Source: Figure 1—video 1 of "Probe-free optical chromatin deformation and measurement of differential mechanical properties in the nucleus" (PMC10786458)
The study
The authors scan an infrared laser (1455 nm) rapidly along a line beside the nucleus of a living cultured cell, making a steep local temperature gradient, and film the nucleus to study the material properties of its contents.

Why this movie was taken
It is the temperature-stimulated example, paired with an unstimulated control in a separate movie. The cell is a mouse NIH-3T3 fibroblast transfected with GFP-H2b, a fluorescent histone that labels chromatin (shown in grey; brighter means denser chromatin). One nucleus, single panel, spinning disk confocal, chamber held at 36°C. The heating line lies along the bottom of the nucleus; at the medium laser power used, the nucleus warms by about 2°C on average. Recorded at 4 frames per second, played at 4× real time. Stimulation lasts 10 s; the general protocol is 20 s without laser, 10 s with laser, 30 s without, but no clock or laser marker is visible in the frames seen, so exact laser times in this file are unsure. No scale bar seen.

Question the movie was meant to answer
Does a local temperature gradient have any effect on the chromatin or the outline of the nucleus, and if so, where, when and for how long?

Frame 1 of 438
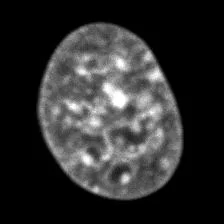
This interphase fibroblast nucleus is a membrane-bound compartment in which chromatin, a long polymer of DNA wrapped on histones, shares space with nucleoplasm and nucleoli. GFP-H2b reports the chromatin. Its brightest clumps are probably chromocentres, where mouse pericentromeric satellite DNA from several chromosomes clusters into compact heterochromatin. The dark hollows are chromatin-poor; the larger ones, rimmed by denser chromatin and some with a bright clump against them, are most likely nucleoli, the sites of ribosome assembly. A faint continuous rim fits chromatin lying against the nuclear envelope, where in other work the lamina tethers heterochromatin and stiffens the shell.

Chromatin in living nuclei normally jiggles through thermal and ATP-driven motion, but tethers and crowding keep large domains in place over seconds. Heating the lower edge by a few degrees will test whether a temperature gradient can push the contents, and whether they flow like a liquid, spring back like a solid, or both.

The nucleus appears to be intact and at rest: its outline is smooth and oval, and no chromosomes are condensing for mitosis. The protocol suggests the laser is still off, so I take this arrangement of chromocentres, hollows and envelope as the reference, though one frame cannot show motion.

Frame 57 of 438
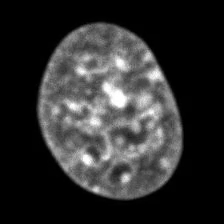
The nucleus holds a steady state: its chromatin fluctuates locally, but nothing moves in concert. The chromocentres, including the two-lobed central one, stay beside the same neighbours, and the envelope keeps its outline. The thinner chromatin strands bordering the large, probably nucleolar, hollow blur and sharpen slightly without drifting in a consistent direction. This fits polymer segments jiggling through thermal and ATP-driven forces while crowding, crosslinks and attachments to the lamina and nucleoli hold the larger domains in place, though small focus changes could contribute to the flicker.

The chromatin near the lower edge, where heating should be strongest, moves no more than the rest, so I see no sign of a thermal response yet. That fits the laser still being off, but stillness alone cannot prove it. This interval adds the motion baseline that the first frame could not give: a directed shift shared by many domains would stand out against it.

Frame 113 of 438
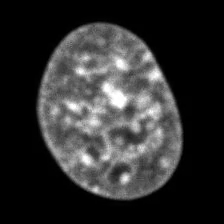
The nucleus remains in its resting state, with chromatin fluctuating locally inside a stable framework. The chromocentres keep their spacing, including the two-lobed central one and those against the probable nucleoli, and the envelope's outline is unchanged. Finer chromatin is more restless: the strand beside the large hollow loses some sharpness and the small patch inside that hollow dims. These changes are small and share no direction, so they fit local polymer motion or slight shifts through the focal plane rather than bulk flow.

The lower edge shows no displacement that would mark a heating response. If the file spans the full 60 s protocol, this moment falls around 15 s, probably still before the laser. The longer baseline strengthens the view that large domains are mechanically confined over seconds. It cannot yet say whether that confinement is elastic or merely very viscous, which needs a push and then its release.

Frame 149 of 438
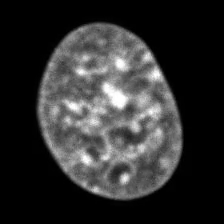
The nucleus is still at rest, and its chromatin shows only local fluctuations. The envelope keeps its outline, and the chromocentre against the lowest nucleolus-like hollow, among the domains closest to the heating line, stays seated in the same place. The two lobes of the central chromocentre look slightly more continuous, while the clump near the lower right envelope and the faint patch inside the large hollow dim a little. These changes are scattered and share no direction, so they probably reflect polymer motion or domains shifting slightly through the focal plane, rather than decompaction or heat-driven transport.

If the file spans the full protocol, this moment lies near 20 s, close to the expected laser onset. The lack of displacement therefore shows only that no visible response has begun, not that chromatin resists the gradient. It makes this arrangement a good reference for the seconds that follow.

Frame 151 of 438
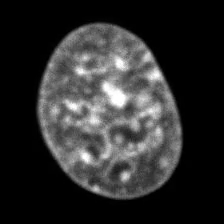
Chromatin has made its first concerted move, away from the heating line. The chromocentre in the lowest nucleolus-like hollow, the one beside the hollow to its left and the patch in the large hollow all shift inward together, by about 1% of nuclear length within one recorded image. The central chromocentre moves about half as far, the far end barely shifts, and the envelope nearly keeps its place. A shift that fades with distance points to strain within the chromatin network rather than the whole nucleus sliding.

The step appears abruptly, near 20 s if the file follows the protocol, so it probably marks laser onset. The gradient may be driving chromatin toward cooler nucleoplasm (thermophoresis), with fluid filling the space left behind; heat-driven flow or expansion could contribute. The thin peripheral chromatin on the heated side dims by about 14% without moving away, which is probably GFP fluorescing less when warm. Chromatin just inside it dims by up to 30%, so some of it has probably also left, opening a dark pocket. A slight focus change could add to this, since the patch in the large hollow sharpens. Whether the step is elastic or viscous remains open.

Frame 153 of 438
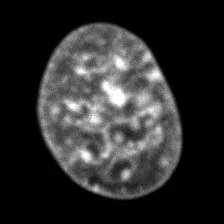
Chromatin is still retreating from the heating line, so the earlier shift was the start of a sustained movement rather than a completed step. The lowest probable nucleolus and its chromocentre move inward together, which suggests they are mechanically coupled. The patch in the large hollow, although deeper, moves just as far, the central chromocentre by somewhat less, and the far end hardly moves. The network between the centre and the cool end is therefore being compressed.

Behind it, the dark pocket spreads into a crescent just inside the lower envelope. The thin peripheral chromatin layer and its bright clump stay with the nearly stationary envelope, probably held by lamina tethers, so the interior is pulling away from an anchored rim. Nucleoplasm is probably filling the gap as chromatin moves out. The rim dims no further while the crescent keeps darkening, and this, with the ordered displacement, weakens focus drift or heat-dimmed GFP as the main explanation. It fits thermophoresis, though heat-driven flow could contribute. With the movement still under way, elastic and viscous responses cannot yet be separated.

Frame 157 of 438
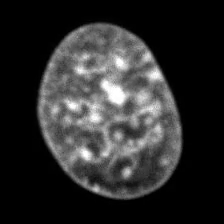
Chromatin keeps moving away from the heating line, but it is already slowing. The chromocentre of the lowest probable nucleolus advances inward with its hollow by about half as much per image as in the first steps, and the one to its left slows similarly. The patch in the large hollow keeps pace with the lowest chromocentre and the heat-facing lobe of the central chromocentre moves nearly as far, while the far end still barely moves. The depleted zone widens toward both lower flanks, yet the envelope, its thin chromatin layer and the clump on the lower rim nearly hold their places, so the anchored edge still resists the pull.

The heat dimming of the rim was complete in one image and has stayed level, which suggests that the temperature there settled quickly. Continued, decelerating motion under a steady gradient suggests a network delayed by internal friction or by fluid seeping through it, rather than a purely elastic jump. There is no plateau yet. Domains keep their neighbours, which argues against free liquid flow; whether they return after release remains the test.

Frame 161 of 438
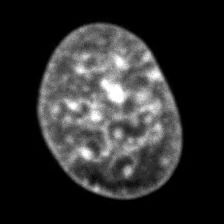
Chromatin deep in the nucleus is now taking up more of the deformation. Over roughly half a second, if the file spans the protocol, the patch in the large hollow, the central chromocentre and the clump beside it move away from the heat about as far as the chromocentre of the lowest probable nucleolus does, while the far end barely shifts. Compression is therefore falling increasingly on chromatin between the nuclear centre and the cool end. This delayed spread fits stress passing through a connected network slowed by friction or by nucleoplasm draining from its pores, although the gradient could also be pushing deep chromatin directly.

The central chromocentre advances while the clump against the right envelope, at a similar depth, almost stays put, which supports anchoring along the sides as well as at the heated rim. The lower depleted zone persists and its upper border recedes slightly. Domains remain in register with no clear plateau, so the response is still loading.

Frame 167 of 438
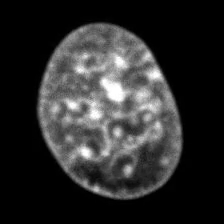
The fastest chromatin displacement has now shifted from the heated side to mid-depth. The patch in the large hollow, the small clump beside it and the central chromocentre keep moving away from the heat, while the chromocentre of the lowest probable nucleolus advances less. The far end stays nearly fixed, so chromatin between it and the centre is still being compressed.

Near the heat, the slowing suggests that the driving force is approaching balance with network elasticity and tethers, although a slow viscous creep would look similar this early. Deeper chromatin probably lags because stress must spread through the network while nucleoplasm drains from its pores. The lowest nucleolus-like hollow stays open with a clear chromatin rim, and its inner side advances as far as its chromocentre, so this probable nucleolus is mainly being carried as a unit. The depleted crescent persists and the envelope holds its outline, so the response is slowing locally but has not reached a plateau throughout the nucleus.

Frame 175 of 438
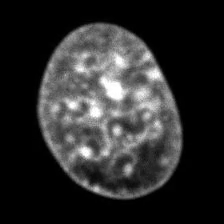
The chromatin network is still creeping toward the cool side, with the largest displacements along its middle. Over about a second, the clump beside the large hollow, the patch inside that hollow and the central chromocentre advance together by about 1% of nuclear length. The chromocentre of the lowest probable nucleolus moves inward by less than half as much, and the one to its left hardly at all, so chromatin near the heat keeps slowing toward balance.

Movement now also differs across the nucleus: the advancing clump draws away from the small chromocentre to its left, which stays almost put, and the clump on the right envelope shifts only slightly. Chromatin is therefore probably being sheared between a mobile core and tethered flanks. The chromocentre beyond the central one inches forward, while the far end stays nearly still, so compression is still building ahead of it.

The depleted zone and envelope outline persist, and domains keep their neighbours. This favours slow creep of a connected network, with nucleoplasm probably draining through it, over free flow.

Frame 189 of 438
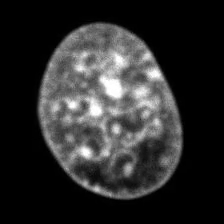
Chromatin is still creeping away from the heating line, but motion now persists mainly at mid-depth. Over about 2 s, the central chromocentre, the patch in the large hollow, and the clumps on either side move farther toward the cool end, more slowly than before. The chromocentre of the lowest probable nucleolus and the one to its left hold almost still, which supports near-balance close to the heat, with thermophoretic push probably offset there by network elasticity and tethers.

The chromocentre of the lowest probable nucleolus has become elongated along the direction of pull, so it seems to be stretched between the retreating core and the anchored rim. On the cool side, the clumps flanking the core brighten although the nucleus as a whole is dimmer than before heating, as expected if chromatin is packing together there. The chromocentre beyond the central one and the finer chromatin of the far end inch forward, while only the far envelope stays fixed. The lag fits a viscoelastic network whose inner part is still relaxing as nucleoplasm drains through it.

The depleted crescent stays open and the envelope keeps its outline. Slowing alone cannot separate elastic balance from very viscous creep; recovery after release can.

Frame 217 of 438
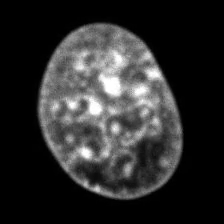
Chromatin is now in slow creep, with the remaining motion concentrated around the centre of the nucleus. Over about 4 s, the central chromocentre and the clump beside the large hollow edge farther from the heat, while the patch inside that hollow moves less. The chromocentres nearest the heating line no longer advance and ease back by a fraction, so chromatin there has reached or slightly passed its balance point. The finer chromatin of the far end follows slightly, and chromatin ahead of the centre is compressed a little more.

The chromocentre of the lowest probable nucleolus is drawn out further along the pull, as if stretched between the core and the rim. The depleted zone stays open, with patchy, probably residual chromatin inside it, and the envelope keeps its outline. No domain rebounds by more than this slight amount, which suggests the gradient is still on, although the protocol puts shut-off close to this moment.

A fast step followed by seconds of slowing creep fits a viscoelastic network, with internal friction or draining nucleoplasm delaying its deeper parts. Slowly rearranging crosslinks could also contribute; only release will show how much strain was stored elastically.

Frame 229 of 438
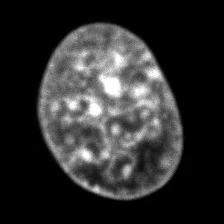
Chromatin has begun to recoil toward the heating line, so part of the strain was stored elastically. For most of this interval the network stays almost still, near a plateau. Then, within the last half second, the chromocentre of the lowest probable nucleolus, the one to its left, the patch in the large hollow and the clump beside that hollow move back together. The central chromocentre follows by less, and the far end and envelope hardly move.

The reversal comes about 10 s after onset, which matches the stimulation time, so it probably marks laser shut-off. The thin peripheral chromatin on the heated side brightens at once without moving, as cooling GFP should, and supports this. With the gradient gone, compressed chromatin on the cool side and stretched links to the anchored rim can pull the network back, drawing nucleoplasm the other way. The depleted crescent is less dark, mainly on its left, which fits chromatin starting to return, although GFP cooling adds to it.

Domains near the heat lead again, as at onset. The return is only partial so far, which leaves open slow recovery or permanent rearrangement.

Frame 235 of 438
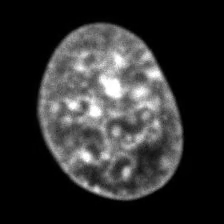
Chromatin keeps recoiling toward the heating line, so the earlier reversal was the start of a sustained recovery. Over just under a second, the patch in the large hollow and the clump beside it move back farthest. The chromocentres nearest the heat and the central chromocentre follow by smaller but clear amounts. The far end and the clump on the right envelope hardly move, so the core is again sliding past tethered flanks, now in the opposite direction.

The return is spread over successive steps rather than one snap. Since the gradient probably dissipates quickly after shut-off, this fits stored elastic strain being released against internal friction, with nucleoplasm probably draining back through the network. The strong mid-depth motion suggests relaxation is spreading inward, as loading did.

The depleted zone fills unevenly. Beneath the left-hand chromocentre about a third of the lost signal has returned, some of it probably because GFP has cooled, while the right-hand pocket stays much darker. Domains keep their neighbours and the envelope its outline; how complete recovery will be remains open.

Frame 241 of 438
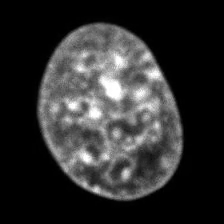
Chromatin is still recoiling toward the heating line, and the release of strain now takes in more of the core. Over just under a second, the patch in the large hollow and the clump beside it move back about equally. The central chromocentre and the one in the lowest probable nucleolus follow nearly as far, while the chromocentre to that one's left advances less. Beyond the centre, the next chromocentre inches back, and the clump on the right envelope moves least.

This broad mid-depth return supports relaxation spreading inward through a connected network, probably as compressed chromatin re-expands and nucleoplasm drains back. It comes in successive steps with no clear stop, so recovery is still under way.

The strand bordering the right-hand depleted pocket edges into it, but the pocket stays open. The left side of the depleted zone has regained nearly half of its signal, and there the neighbouring chromocentre is also closest to home. Refilling that goes with the return of the adjacent domains suggests chromatin re-entering as a coherent network rather than as freely moving material. The envelope outline holds.

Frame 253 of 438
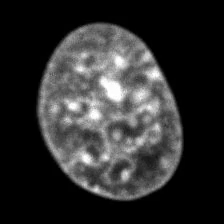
Chromatin continues to recover, now as a slow creep led by the core. Over about 1.6 s, the patch in the large hollow, the clump beside it and the central chromocentre edge back toward the heating line nearly as one unit, about twice as far as the chromocentres nearest the heat, which are closer to home. The chromocentre beyond the centre also inches back, so relaxation has reached deeper chromatin, and the compressed cool side is probably re-expanding. The clump on the right envelope and the far end move least, as tethering would predict.

The core takes about twice as long as before to cover a similar distance, so recoil is slowing. Strain that returns seconds after the probable shut-off points to elasticity damped by internal friction or draining nucleoplasm.

The strand above the right-hand pocket moves in with the core, yet that pocket has regained only about a quarter of its lost signal, while the left side of the depleted zone has regained more than half. Recovery is therefore incomplete and uneven, and some residual deformation could yet persist.

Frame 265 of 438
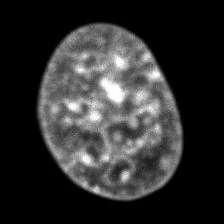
Chromatin is still relaxing toward the heating line, and the core again recovers farther than the chromatin nearest the heat. Over about 1.6 s, the patch in the large hollow, the clump beside it and the central chromocentre creep back together. The chromocentres close to the heat move about half as far, the one beyond the centre only inches back, and the far end shifts least. This lag fits strain still draining out of the deeper, previously compressed network, probably resisted by internal friction and returning nucleoplasm.

The central chromocentre's heat-facing lobe advances a little more than its other lobe, hinting that the domain itself is re-extending, although slight rotation or a focus change could look similar.

The left side of the depleted zone has now regained about two thirds of its lost signal. The strand above the right-hand pocket advances with the core, yet that pocket remains open about 5 s after the probable shut-off. Chromatin therefore recovers more slowly than it was first displaced, and full reversibility is still unproven.

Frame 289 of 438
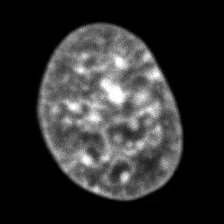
Chromatin is still creeping back toward the heating line, and the depleted zone continues to fill. Over about 3 s, the patch in the large hollow, the clump beside it, the central chromocentre and the chromocentre of the lowest probable nucleolus return by small, similar amounts, while the far end and the clump on the right envelope hardly move.

The left side of the depleted zone has regained about four fifths of its lost signal. The strand above the right-hand pocket advances into it, and this slower pocket becomes narrower and less dark. Any GFP brightening from cooling should be long over, so chromatin is probably re-entering as nucleoplasm drains the other way.

The chromocentre of the lowest probable nucleolus, drawn out during the push, is back near its original roundness. The waist between the central chromocentre's two lobes is also clearer as its heat-facing lobe moves ahead. Together these suggest that chromatin domains were themselves deformed and are regaining shape, although rotation or focus could contribute. Slow recovery about 8 s after the probable shut-off fits a damped elastic network with long relaxation times; some displacement may still remain.

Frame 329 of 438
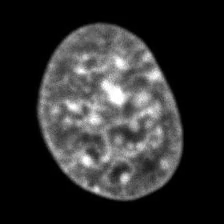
Chromatin is still relaxing toward the heating line, but recovery has become a very slow tail. Over about 5.5 s, the central chromocentre, the clump beside the large hollow and the patch inside it creep back by small, similar amounts. The chromocentre of the lowest probable nucleolus moves nearly as far, while the one to its left, already almost home, moves less. The chromocentre beyond the centre shifts only slightly, and the envelope holds its outline.

The left side of the depleted zone has nearly refilled. The right-hand pocket, at about half of its lost signal, shrinks to a smaller dark core as chromatin density rises around it, so refilling continues even though domain motion has slowed. Probably the remaining elastic stress is now weak against internal friction and the resistance to nucleoplasm draining back.

Persistent return about 14 s after the probable shut-off, with neighbours kept, supports a connected viscoelastic network with slow relaxation modes. The remaining pocket leaves open whether recovery will be complete or some crosslinks have rearranged.

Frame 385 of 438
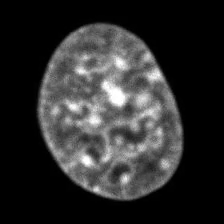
Chromatin has nearly stopped relaxing, with only a faint residual creep toward the heating line. Over about 8 s, if the file spans the protocol, the heat-facing lobe of the central chromocentre edges back a little and its waist becomes clearer. The clump beside the large hollow and the patch inside it shift barely more than their normal jiggle. The chromocentres nearest the heat, the far end and the envelope essentially hold still.

The clearest change is in the right-hand depleted pocket, whose dark core becomes smaller and less dark. Chromatin density there is probably still recovering through local polymer spreading and slow re-entry, even though the large domains have almost settled. Small focus changes could contribute.

About 22 s after the probable shut-off, this near-plateau suggests that most of the elastic stress has been spent and the remainder is weak against internal friction. The unchanged domain neighbours again argue against free flow. A slight deficit remains in the pocket, so slow recovery and minor permanent rearrangement are both still possible.

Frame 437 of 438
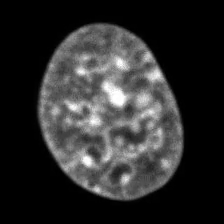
Chromatin has settled back into near-rest, with little directed recoil left to separate from its normal jiggle. Over about 7 s, the chromocentres near the heating line and in the core shift only marginally. Some domains at the far end move about as little in the same direction, so slight drift of the whole nucleus could explain this as well as residual relaxation. The waist of the central chromocentre softens and varies without heating, so its earlier sharpening is weaker evidence for re-extension than I suggested.

The right-hand depleted pocket keeps a faint dark core and no longer clearly fills. It remains about a fifth dimmer than before heating, more than the overall loss of GFP signal, while the left side of the depleted zone has essentially recovered. About 28 s after the probable shut-off, this could be a very slow relaxation, a small permanent rearrangement or ordinary density variation.

Overall, the probable heating displaced chromatin reversibly to a large extent, while the envelope barely deformed. Preserved neighbours, delayed loading and slow recoil favour a connected viscoelastic network over a simple liquid, with thermophoresis the likely, though unproven, driver.

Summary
In this nucleus, chromatin behaves as a connected, partly anchored network through which nucleoplasm can probably flow. The response lasts 38 recorded images, which matches the 10 s stimulation at nearly 4 images per second and sets the times used here. For about 20 s, chromatin only jiggles locally. At about 20 s, probably at laser onset, it begins moving away from the heating line, leading near the heat and fading toward the far end. A chromatin-poor zone opens just inside the lower envelope, while the thin peripheral layer stays put. Over the next 10 s, motion near the heat stops after about 4–5% of nuclear length, while mid-depth domains go on to about 8% and domains beyond the centre to about 3%. Chromatin is thus compressed toward the cool end and stretched toward the anchored rim. At about 30 s, probably at shut-off, it recoils, faster near the heat than in the core. By the end, near 58 s, most domains are close to their starting places, with a faint residual pocket on the right. Preserved neighbours, creep and recoil fit a viscoelastic solid over these seconds, damped by internal friction or fluid drainage. Other work finds both fluid-like and gel-like chromatin, depending on probe and scale (reviewed in PMC12359041). Thermophoresis is the likely driver, but is not proven here.

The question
The movie answers this clearly for one nucleus: a directed chromatin displacement occurs during the expected heating period, whereas the outline moves by no more than about 0.5% of nuclear length at the heated edge, some of which may be GFP dimming. Frames 1–149 give a steady baseline; frames 151–153 show onset and depletion beside the heat; frames 217–225 show the deepest displacement; frames 227–253 show recoil; frame 437 shows near-complete recovery. The effect is strongest from the heated side to mid-depth and weak at the far end and flanks. Displacement builds for about 10 s and takes much of the next 28 s to fade. Attribution to heating is well supported: in the paper's unstimulated control movie no directed shift appears at the matching time, a second heated nucleus starts and reverses at the same times, and the heated rim dims and brightens in step with the probable laser switching. The movie does not separate thermophoresis from flow or expansion.

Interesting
1. Chromatin loads and recovers at different rates with depth. Domains nearest the heat reach half of their displacement in about 0.8 s, the core and beyond in 2–3 s. By frame 253, the domains nearest the heat retain about 20–40% of their displacement, the central chromocentre and those beyond it 55–60%. Strain may diffuse through a draining network, or stiffness may vary. The difference is clear; its cause is uncertain. Varying heating duration and mapping displacement in several nuclei would test this.

2. The peripheral chromatin and flank clumps hold while the core slides past, and the depleted zone refills faster on its left than on its right. Lamina tethers are probable, and in simulations such tethering is needed to pass force from lamina to chromatin (PMC12359041), although weaker thermal driving could explain the flanks. Depleting lamin A/C or the lamin B receptor, with the laser line also moved to one flank, would separate these.

3. Chromatin clumps flanking the core brighten by about a quarter and seem to join neighbours by frames 217–225, while the chromocentre nearest the heat lengthens along the pull; both changes then reverse. Compression may bring heterochromatin domains together without lasting fusion, and tension may stretch those near the rim. I am moderately sure of the shape changes, but focus shifts could contribute, and the brightest clumps are too bright to read their density. Fast three-dimensional imaging with labelled HP1 and a nucleolar marker would test it, and show whether nucleoli deform or are simply carried.

